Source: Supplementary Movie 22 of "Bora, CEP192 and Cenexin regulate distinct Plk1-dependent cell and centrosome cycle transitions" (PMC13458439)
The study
Plk1 is a kinase with roles in the cell and centrosome cycles, and several proteins help activate it: cytoplasmic Bora and the centrosomal proteins Cep192 and Cenexin. The authors deplete these by siRNA, singly or together, in human hTERT-RPE1 cells and follow cell-cycle progression live.

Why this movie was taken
It belongs to a set following depleted cells through G2. The description of this file is cut off; from its place in the series it is probably the co-depletion of Bora and Cep192, but this is not certain. Cells express endogenously tagged mRuby-PCNA; SiR-tubulin labels microtubules and SPY505-DNA labels DNA. The colour key is not given; red is probably PCNA, green microtubules and blue DNA. PCNA is diffuse and low in the nucleus in G1, punctate in S, and more uniform and brighter in G2; in mitosis it leaves the chromatin. Single panel, one image every 10 min; the printed clock (h:min) runs from 00:00 to 09:30. Scale bar 5 µm.

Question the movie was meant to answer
How does the followed cell progress through G2 under this treatment, and does it reach mitosis during the recording?

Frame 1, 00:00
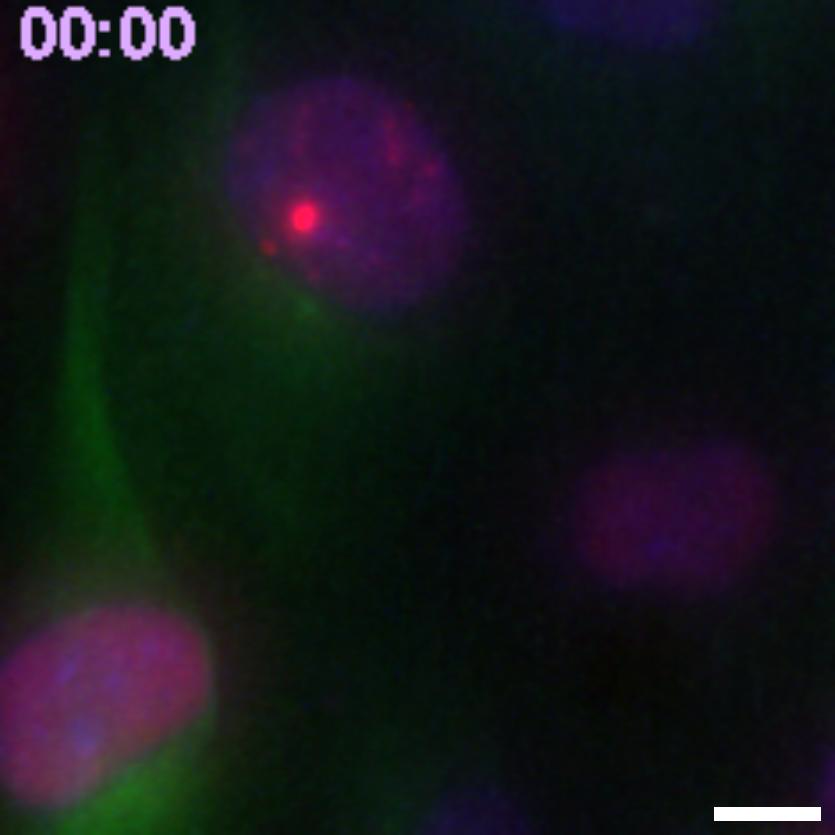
These are human RPE1 cells moving independently through the cell cycle, and PCNA, the sliding clamp that holds polymerases on DNA, reports where each one is. After replication ends, cyclin A-Cdk activity lets Bora help Aurora A phosphorylate Plk1 on its activation loop. Cep192 gathers Aurora A and Plk1 at the centrosome, offering a second site for activation. Active Plk1 then promotes cyclin B-Cdk1 activation and centrosome maturation. If, as is probable, both Bora and Cep192 are depleted here, the experiment asks whether a cell can still build enough Plk1 activity to leave G2, and how late.

The upper cell is probably the one being followed, and it is finishing S phase: PCNA is concentrated in one large focus and a few small ones, some near the nuclear edge, as expected when the last heterochromatin is replicating. The large focus could be the inactive X, but nothing here identifies it. A faint tubulin focus beside this nucleus is probably its centrosome. The lower-left neighbour has bright, nearly even nuclear PCNA, consistent with G2, while the right-hand nucleus is dim and even, suggesting G1 or quiescence. All three nuclei are intact, with no condensed chromosomes or spindle.

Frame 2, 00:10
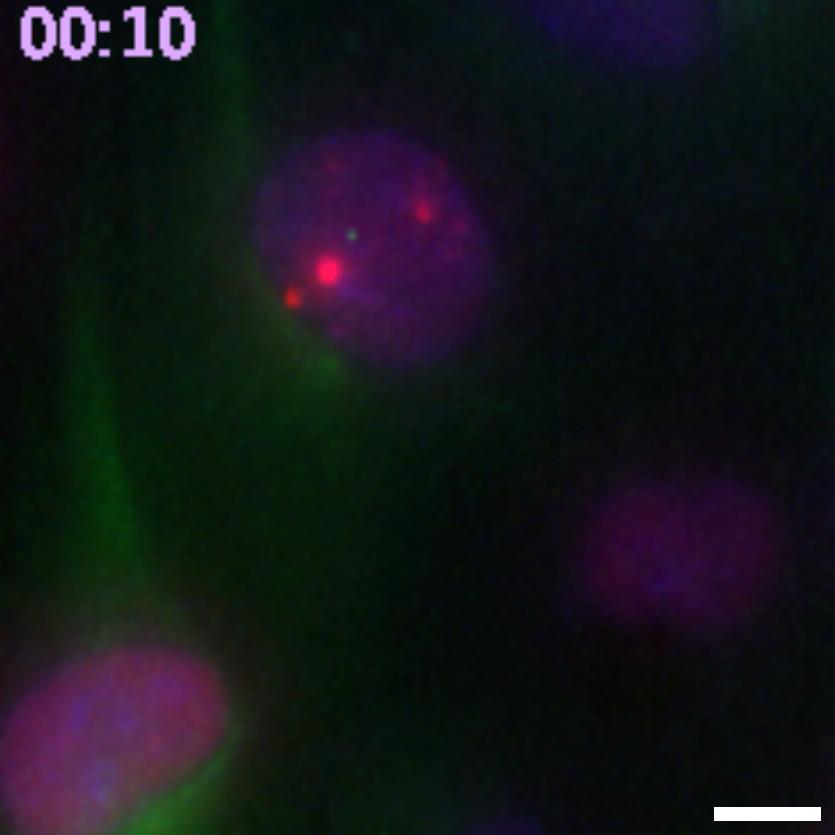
The upper cell is still copying its last stretches of DNA, so it has not entered G2. PCNA remains loaded at discrete sites: the large focus has already lost some signal, while the focus at the nuclear edge and one on the opposite side have become several times brighter and more compact. Late-replicating domains fire and finish in turn, so PCNA probably unloads from completed stretches and loads onto others. A small focus shift between frames could also sharpen some spots, so one step cannot prove this turnover.

The tubulin patch beside the nucleus is still there, which supports it as the centrosome. A second, needle-sharp point over the nucleus is about 0.5 µm wide and absent ten minutes earlier; it looks more like a detector hit than a second centrosome.

The G2-like neighbour keeps its bright, even PCNA and the dim cell is unchanged; neither shows chromosome condensation. All the nuclei shifted in the same direction, mostly field drift rather than migration.

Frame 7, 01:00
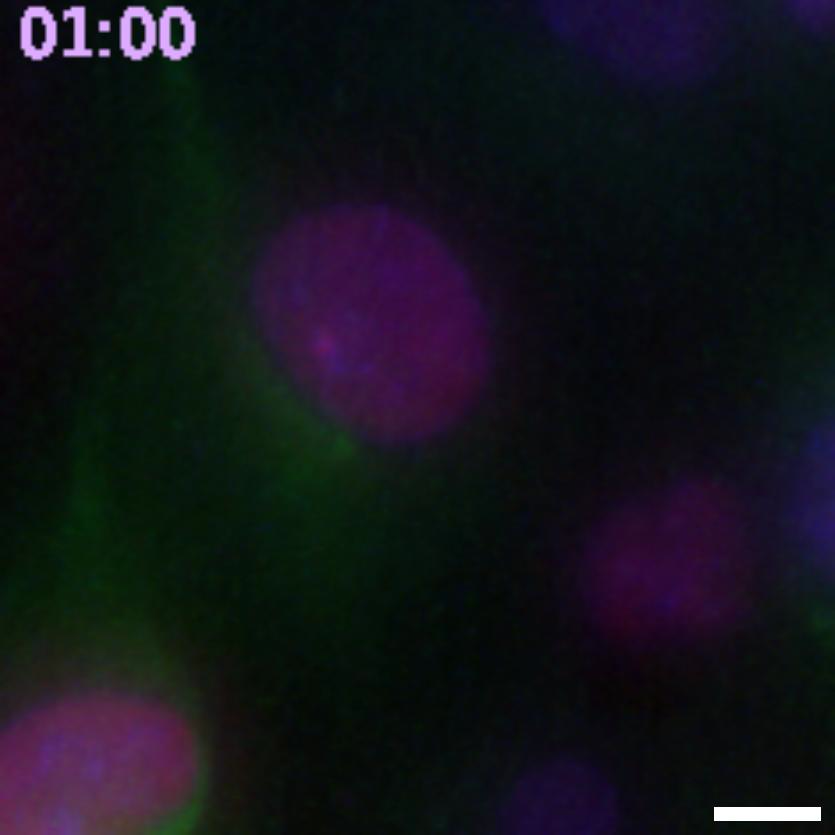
The followed cell is finishing DNA replication and crossing into G2. Its smaller PCNA foci faded first and were gone by about 00:40, while the largest dimmed steadily and is now only a faint spot in otherwise even nuclear PCNA. The last replicating domain is therefore nearly complete. As synthesis ends, clamps are unloaded from DNA (in other work, mainly by the ATAD5 complex [PMC6546911]) and join the freely diffusing pool. That pool does not visibly brighten, probably because the few remaining foci hold only a small share of the nuclear PCNA. A focus change is unlikely to explain this ordered loss, since the nuclear outline stays sharp.

G2 can thus be timed from roughly 01:00. Completing replication is known to lift restraint on Cdk1 and Plk1 [PMC6039720], so from here any shortage of Plk1 activators should matter most.

The tubulin focus stays beside the nucleus throughout, as expected of the centrosome. The G2-like neighbour still shows no chromosome condensation.

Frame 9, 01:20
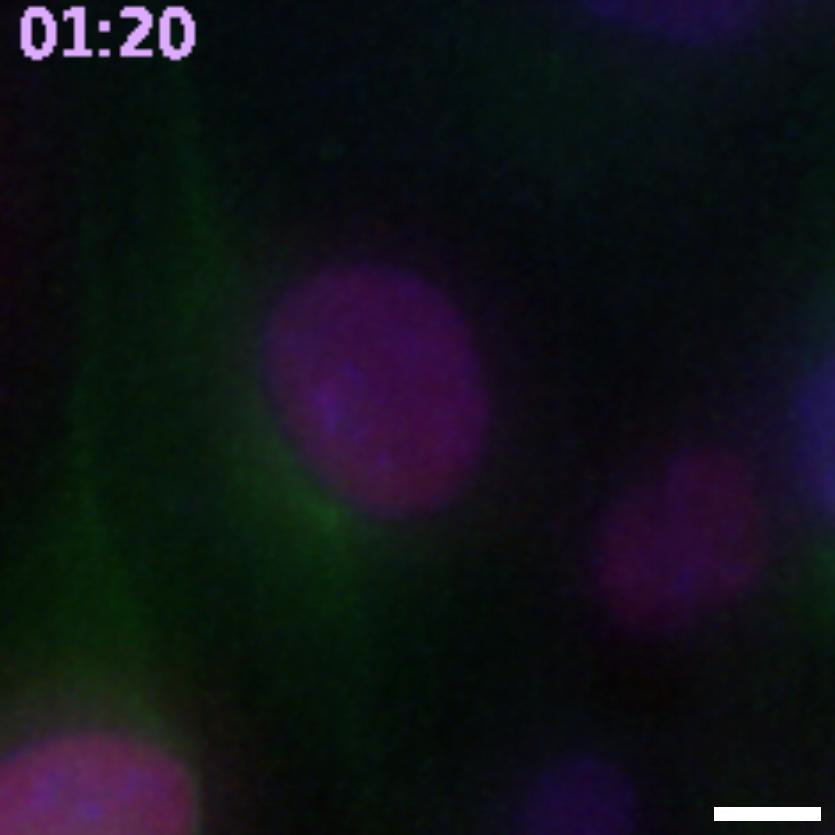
The followed cell has finished visible DNA replication and is now in G2. Its last PCNA focus was barely detectable at 01:10 and is gone by 01:20, leaving the clamp evenly spread through the nucleus, so G2 is better timed from 01:10-01:20 than from my earlier 01:00. A DNA-dense patch remains close to where that focus sat, which supports compact, late-replicating heterochromatin as the last domain copied. Nuclear PCNA has not brightened yet; any G2 rise probably depends on continued accumulation, which takes longer than clamp release.

The tubulin focus stays beside the nuclear edge as the two move about 3 µm together. Other nuclei do not share this path, so it is cell or nuclear movement rather than field drift. This steady pairing strengthens its identification as the centrosome. It shows neither separation into two foci nor a clear gain in microtubules, as expected this early in G2 whatever the depletion.

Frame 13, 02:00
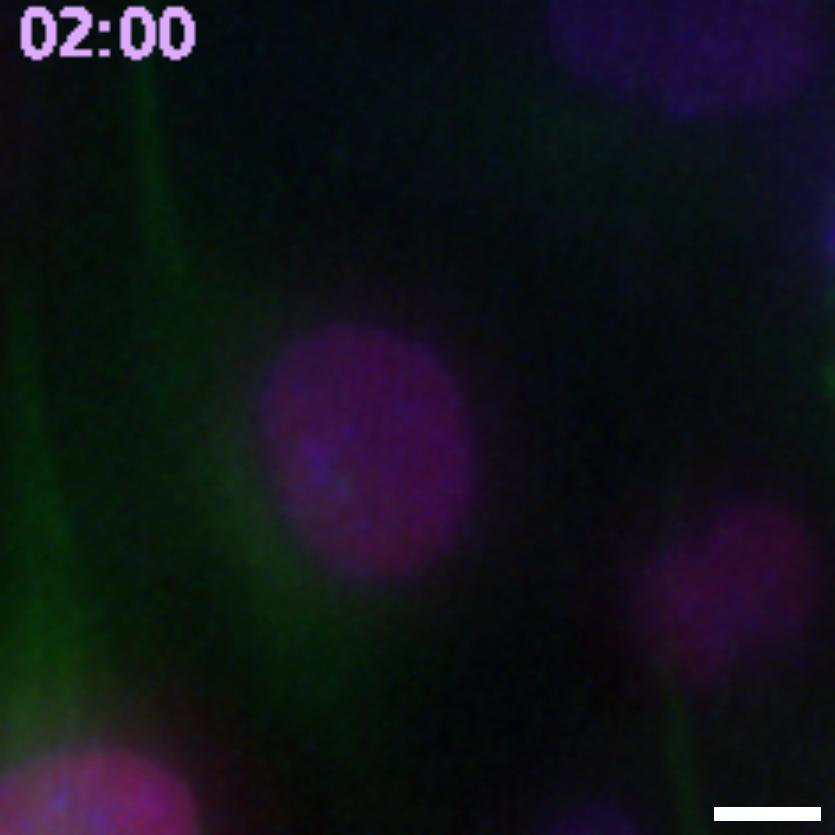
The followed cell remains in early G2, about 40-50 minutes after its last replication focus disappeared. PCNA stays evenly spread with no new foci, so no visible DNA synthesis has resumed, and its level has not risen. The DNA-dense patch persists without wider condensation, as expected of stable heterochromatin in interphase. RPE1 G2 usually lasts several hours, so the absence of mitosis does not yet show an effect of depletion. Any Plk1 activity being built now is invisible to these markers.

The tubulin point holds to the nuclear edge until 01:40; a faint point is then just inside the nuclear outline at 01:50 and well inside it by 02:00. The nucleus has probably slid over or under its centrosome, which remains a single weak focus, so its separation and maturation cannot be judged.

The lower-left neighbour also keeps an intact nucleus, making at least two hours of G2-like PCNA, still within a normal range. The nuclei shift in different directions, consistent with ongoing interphase migration.

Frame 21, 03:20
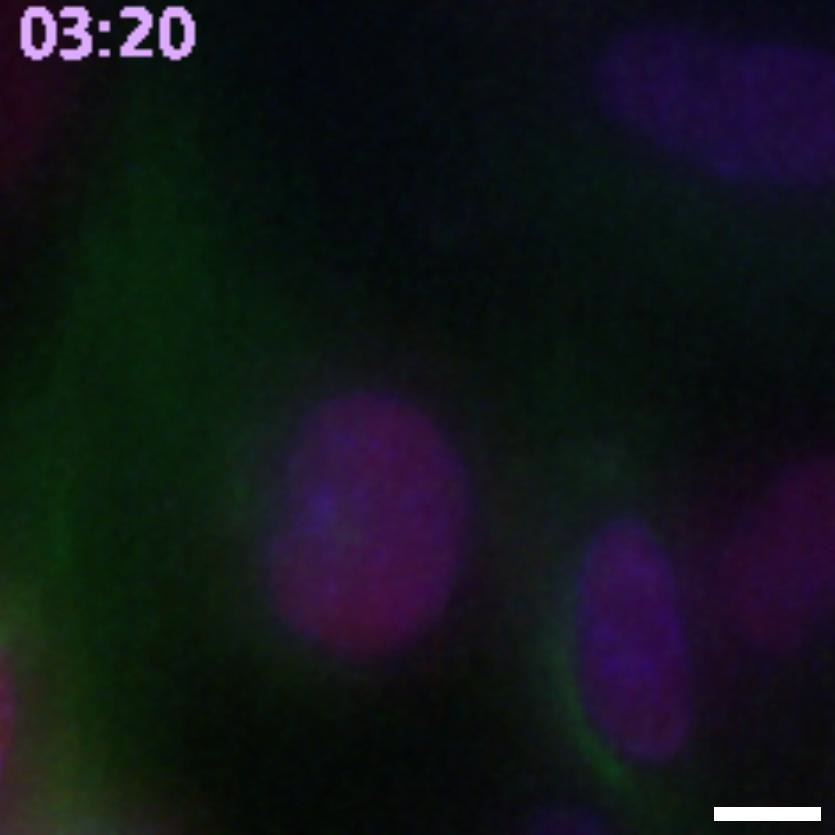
The followed cell is still in G2, about two hours after its last replication focus disappeared. PCNA remains even within an intact nucleus, with no rise I can separate from frame-to-frame variation, and the DNA-dense patch has not spread into wider condensation. Cyclin B-Cdk1 has evidently not reached the level that drives visible prophase, but two hours is within normal RPE1 G2, so this is not yet a delay.

The nucleus turns by about 30° during this interval, carrying its DNA-dense patch, while the single tubulin point stays over it. Microtubule motors acting on the envelope probably drive the turn. With the centrosome above or below the nucleus, its maturation still cannot be judged.

Another cell migrates in from below: its microtubule-rich process advances first, and its elongated nucleus follows by 03:00-03:10, moving about 3 µm in the next 10 minutes. Its low, even PCNA suggests G1 or quiescence, and its movement shows that cells here still polarise and migrate in interphase. The G2-like neighbour has slipped just out of the field by about 03:00, with no mitosis seen.

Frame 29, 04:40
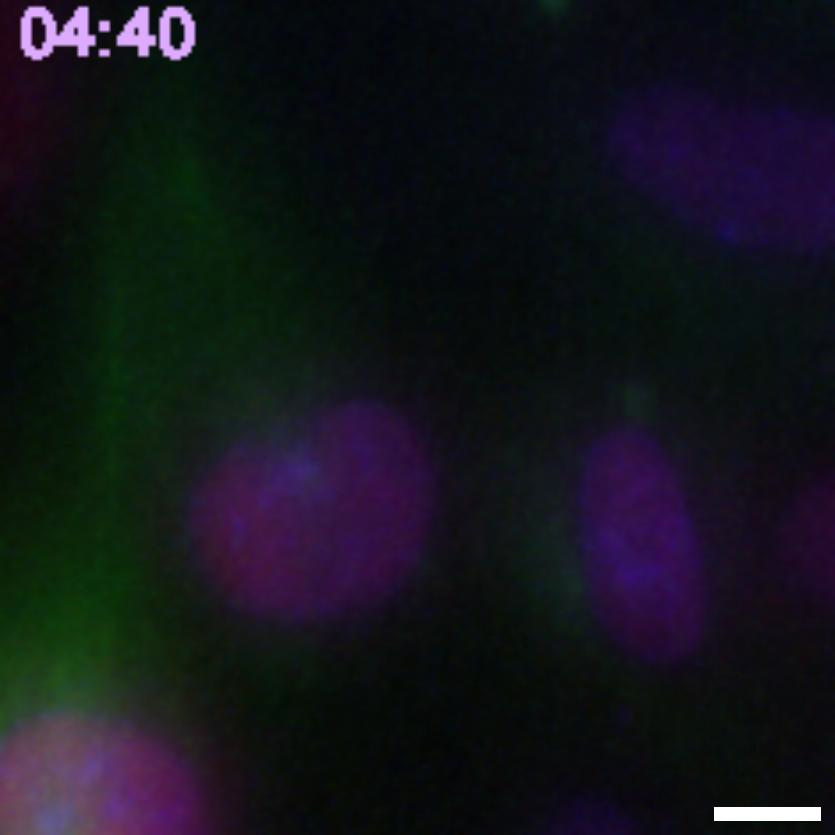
The followed cell is still in G2, about 3 h 20 min after its last replication focus disappeared, but its nucleus is being turned and reshaped. It rotates about 45-50° between 03:20 and 04:40, faster than before, as its DNA-dense patch shows. A shallow dent by 04:30 deepens into a clear notch by 04:40 beside that patch, where a tubulin streak now runs inward to the centrosome-like point. Centrosomal microtubules and dynein are probably pressing or pulling on the envelope there. In other human cells dynein is recruited to nuclear pores in G2 and ties centrosomes to the nucleus [PMC2850381], but dents also occur in other interphase cells, so this is not proof of approaching mitosis. PCNA stays nuclear and even without rising, and chromatin has not condensed more widely. The cell is therefore still short of visible prophase, though not clearly late.

The migrating neighbour's nucleus advances until about 03:50, then slows as the microtubule-rich process beside and behind it fades.

A bright-PCNA nucleus enters at lower left from about 04:10, probably the earlier G2-like cell returning. Strong tubulin overlaps it, but PCNA remains nuclear and no spindle is visible; if it is the same cell, its G2 now exceeds 4.5 hours.

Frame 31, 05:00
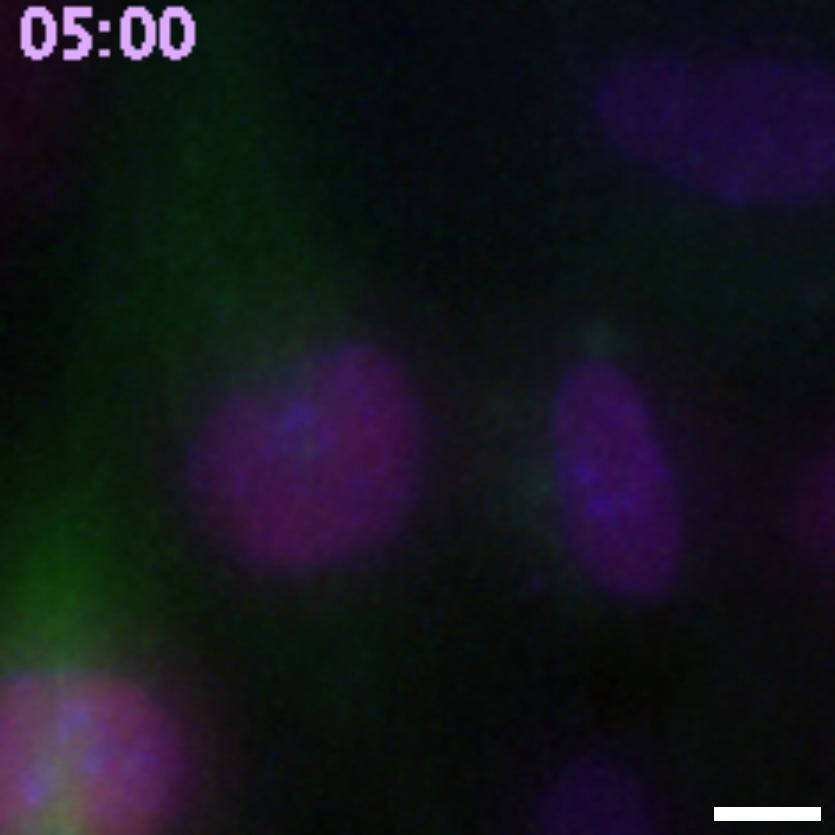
The followed cell remains in G2, about 3 h 40 min after its last replication focus disappeared. Its nuclear notch shallows at 04:50 and is distinct again by 05:00, though less sharp than at 04:40. The envelope is therefore yielding and recovering within 10 minutes, as expected from fluctuating cytoskeletal forces, which weakens my earlier hint that the notch might herald prophase. PCNA is still nuclear and even, and DNA has not condensed beyond the existing patch.

The bright-PCNA cell at lower left now shows several DNA-dense patches on either side of a tubulin streak that crosses its nucleus. Microtubules probably lie in a groove or fold of the envelope; early prophase condensation is possible, but PCNA has not left the nucleus and no spindle has formed.

The elongated neighbour keeps a faint tubulin point at its leading nuclear tip, probably its centrosome. Most of the movement is shared by all the nuclei, so it is field drift; this nucleus advances only about 1 µm more.

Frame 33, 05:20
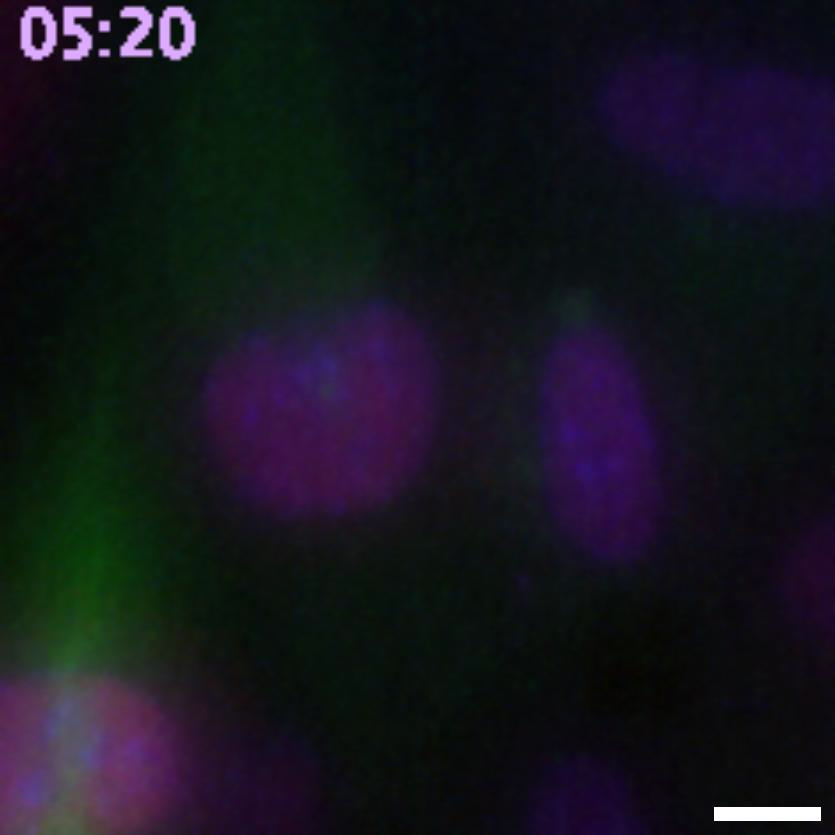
The followed cell is still in G2, about 4 h after its last replication focus disappeared. That is around typical G2 lengths reported for RPE1, so a delay would show only from here on. PCNA remains nuclear and even, and the DNA-dense patch has not spread into general condensation. The notch persists as a broad dent, and a faint tubulin point is clearer beside the patch at 05:20. This is probably a centrosome pressed against the envelope, seen slightly better in focus; one weak point shows neither separation nor maturation.

The nucleus travels about 2.5 µm toward the diffuse microtubule-rich area ahead of it. The elongated neighbour advances about 2 µm with its tubulin point still leading, which supports a centrosome-forward migrating cell. Other nuclei stay put or move the opposite way, so this is mostly migration rather than field drift.

The bright-PCNA cell keeps its nuclear PCNA and its tubulin-filled cleft, with no further condensation. Persistence for 20 minutes favours an envelope fold over early prophase.

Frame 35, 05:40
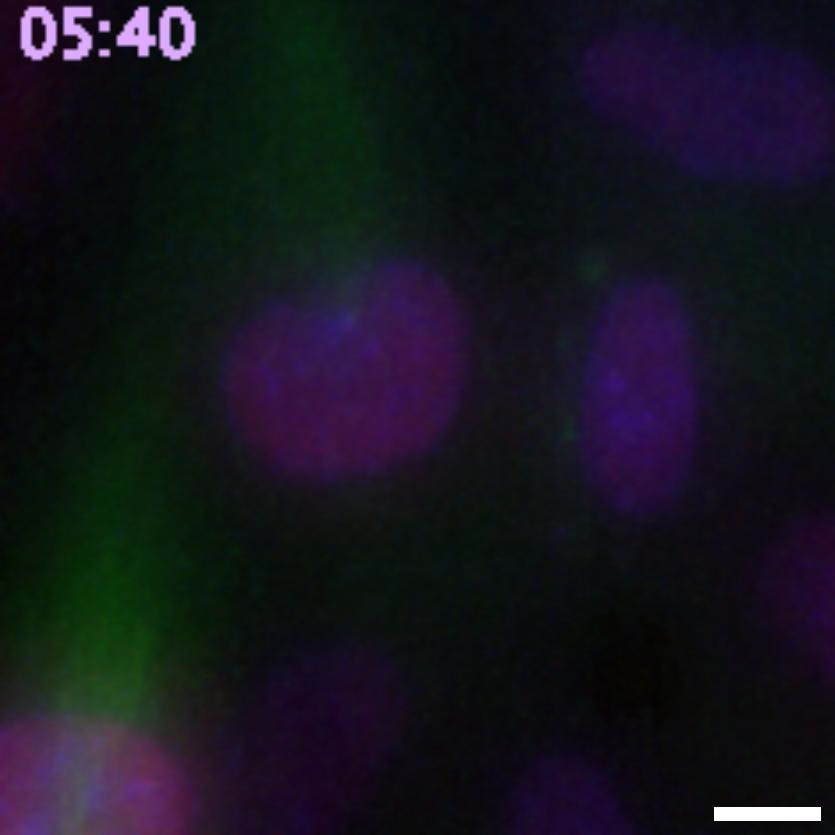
The followed cell is still in G2, about 4 h 20 min after its last replication focus disappeared, and shows no sign of entering mitosis. PCNA remains nuclear and even, and chromatin has not condensed generally. This is at most a mild delay so far, and without a control cell in the field it cannot be assigned to the depletion.

The nuclear notch sharpens again, with the faint tubulin point now at its apex. Point and nucleus travel about 2 µm together toward the microtubule-rich area ahead, which strengthens the idea of a centrosome seated in the dent. The nucleus turned almost 50° in the hour before the notch formed but at most about 15° in the hour since, so seating the centrosome in the envelope may also hold the nucleus in place. Dynein pulling on the envelope, or the nucleus pressing against a stiff microtubule array, could explain the dent. There is still only one weak focus, so no centrosome separation is visible.

The elongated neighbour's nucleus moves nearly 3 µm and turns, leaving its tubulin point beside rather than directly ahead of the tip; nucleus and centrosome are thus loosely coupled. The bright-PCNA cell keeps its nuclear PCNA and tubulin-crossed cleft, further favouring a stable fold over prophase.

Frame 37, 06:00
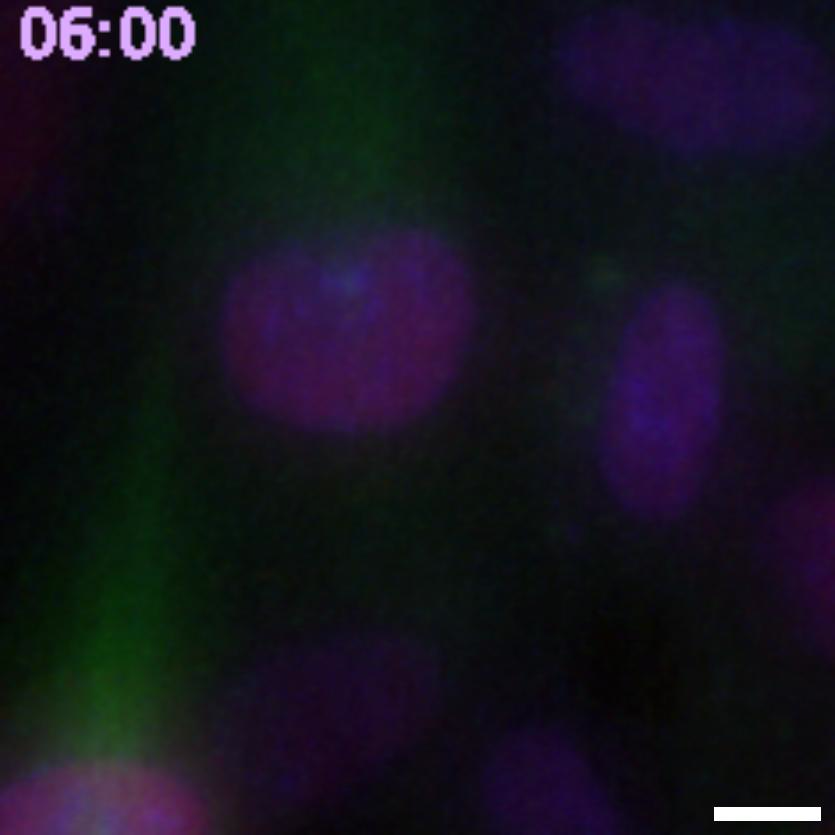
The followed cell is still in G2, about 4 h 40 min after its last replication focus disappeared. PCNA remains nuclear and even, and chromatin shows no general condensation, so cyclin B-Cdk1 activity has not reached the level that drives visible prophase. G2 is now moderately long, but one cell without a control cannot show that the depletion caused it.

The nucleus moves about 2 µm further toward the microtubule-rich area. Its notch is already shallower at 05:50 and is a broad dent by 06:00, as the lobe beside it advances. The tubulin point travels with the nucleus but becomes a hazy patch overlapping its edge. The envelope has probably slid partly over or under the centrosome, relieving the pressure in the dent. The broader signal could reflect defocus, so it is not evidence of maturation or separation.

The bright-PCNA cell moves about 2 µm away, leaving the field with PCNA still nuclear; its cleft is now mostly out of view.

